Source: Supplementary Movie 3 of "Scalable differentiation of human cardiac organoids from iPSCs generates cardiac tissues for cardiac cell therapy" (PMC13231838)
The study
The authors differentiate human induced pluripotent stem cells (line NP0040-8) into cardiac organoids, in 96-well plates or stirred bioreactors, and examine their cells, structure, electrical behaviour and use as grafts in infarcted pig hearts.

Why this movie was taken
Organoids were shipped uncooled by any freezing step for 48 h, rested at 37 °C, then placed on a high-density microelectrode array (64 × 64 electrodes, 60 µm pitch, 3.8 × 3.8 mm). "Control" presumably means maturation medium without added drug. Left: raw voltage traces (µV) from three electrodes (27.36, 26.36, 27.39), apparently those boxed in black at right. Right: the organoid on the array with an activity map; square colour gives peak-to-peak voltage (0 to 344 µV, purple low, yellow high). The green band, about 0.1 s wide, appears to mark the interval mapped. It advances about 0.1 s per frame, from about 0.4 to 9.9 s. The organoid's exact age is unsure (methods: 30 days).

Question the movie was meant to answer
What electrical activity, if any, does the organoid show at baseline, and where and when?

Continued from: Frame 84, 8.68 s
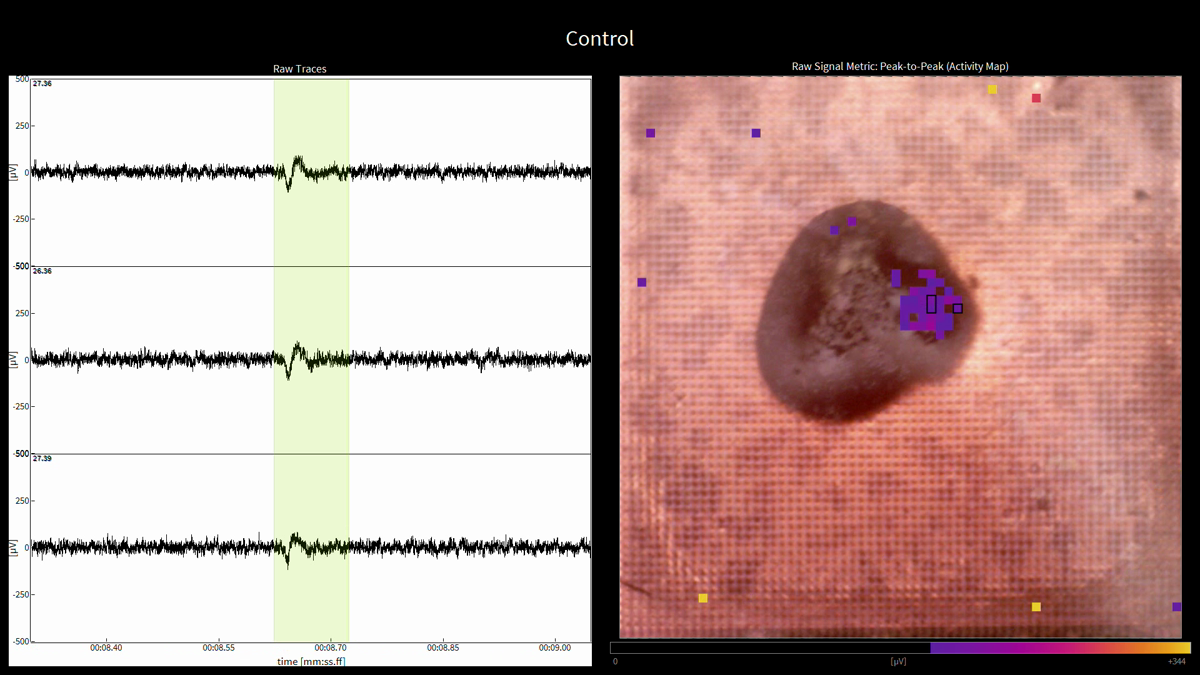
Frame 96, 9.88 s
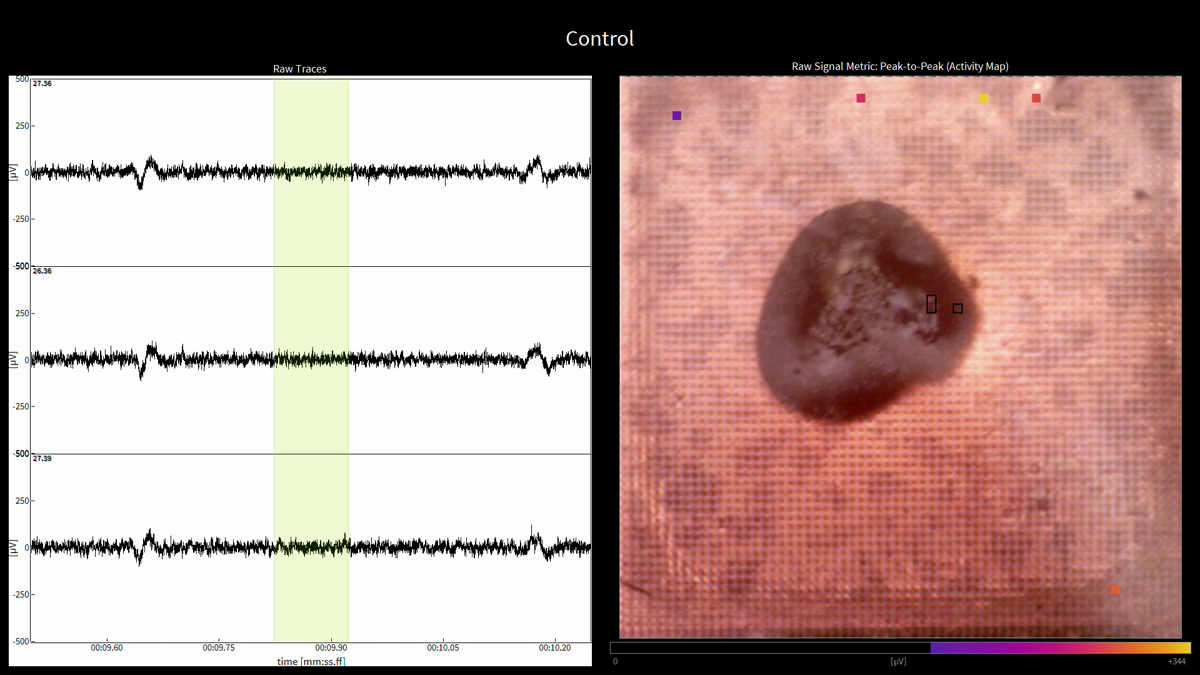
The organoid still paces itself without added drug, but its timing and the spread of excitation now change. The 9.16 s beat is ordinary, with flank and margin both active. The next comes at 9.65 s, only 0.49 s later and about 30 ms earlier than the steady cycle predicts.

At 9.65 s part of the flank's usual core drops below the cutoff, while a looser band of sites lights up from the flank through the tissue between it and the margin. Off-tissue noise is high then, but equal noise at 6.07 s left the core intact. The three traced sites keep their usual dip, rebound and order.

About 0.51 s later, near 10.16 s, their shape changes together: the first dip shrinks to under half, the rebound keeps its height, and a deeper late dip follows near 10.19 s. The outer site no longer clearly leads. In human hearts, early-activated sites record mainly negative waves and late ones prominent positive waves [PMC6055721], so the leading cells or conduction path may have shifted. Changed tissue contact is less likely to reshape all three, but this beat is never mapped, so its origin stays unknown.

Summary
The organoid behaves as self-pacing, electrically coupled heart muscle. Its pacemaker cells probably drift to threshold through pacemaker current and calcium cycling. Sodium and calcium currents would then depolarize neighbours through gap junctions, as in other cardiac tissue.

One flank fires at 0.39 s, each traced site dipping to about −100 µV and rebounding within some 30 ms, then falls silent until 0.91 s. Nineteen mapped beats follow this pattern through 9.65 s. The first 17 intervals all last 0.515 to 0.517 s, about 116 per minute. Beats at 4.52 and 7.61 s look weak on the map because two mapped intervals split them; the traces are normal.

A margin about 0.8 mm away fires after the flank. It lights in the same interval when enough time remains, and in the next one, alone or nearly so, when the flank fires late in the interval (after the 0.91, 4.01 and 7.10 s beats). A slowed version of the same recording times this delay at about 25 ms on six beats from 5.55 to 8.12 s, roughly 4 cm/s, similar to other cardiac organoids [PMC11838751].

Upstroke amplitude shows no decline through 9.65 s. That beat comes about 30 ms early with a looser active area, and the next, near 10.16 s, has an altered shape, so the activation path may have changed.

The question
The movie answers this largely. When is clear: the organoid fires every 0.52 s without any stimulus shown, with near silence between beats (beats at 0.38, 2.48 and 7.08 s; silence at 0.78 and 9.88 s; the kymograph shows the series). Where is partial: a flank about 0.5 mm across is active at every beat, and excitation reaches the margin later (both seen at 6.08 s). Because the map hides signals below about 190 µV, unmarked tissue need not be silent. The flank leads the margin, but the pacemaker site itself is unresolved. The tissue picture appears to be a still, so contraction cannot be judged. Without an unshipped comparison, the movie cannot show what shipping changed.

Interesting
First, after 18 nearly identical beats, one comes early with a different active area, and the next loses over half its first dip and gains a deeper late one at all three sites. The leading pacemaker may have shifted, or the conduction path changed. I am sure of the early beat and the changed shape, but not of the cause: only one altered waveform is shown, it is unmapped, and even the late-firing margin normally dips first. Longer recording with activation-time maps, or optical voltage mapping, would test this.

Second, strong signals stay in the flank, while the margin and the tissue between hover near the cutoff although the wave crosses them. Cardiomyocytes may be unevenly distributed, or contact with the array may vary. I am confident of the order, not of why amplitudes differ. Lowering the cutoff, averaging over beats, calcium imaging, and troponin and connexin 43 staining in the same organoid would separate these.

Third, about 1.9 beats per second is fast: other human iPSC-derived heart tissue has been reported near 0.8 to 0.9 [PMC5511281, PMC8245366]. This could reflect strong pacemaker current or calcium cycling, and requires fairly rapid repolarization. I am sure of the rate, but only guessing at the mechanism. Ivabradine, ryanodine and intracellular or optical action potentials, at controlled temperature, would test it.

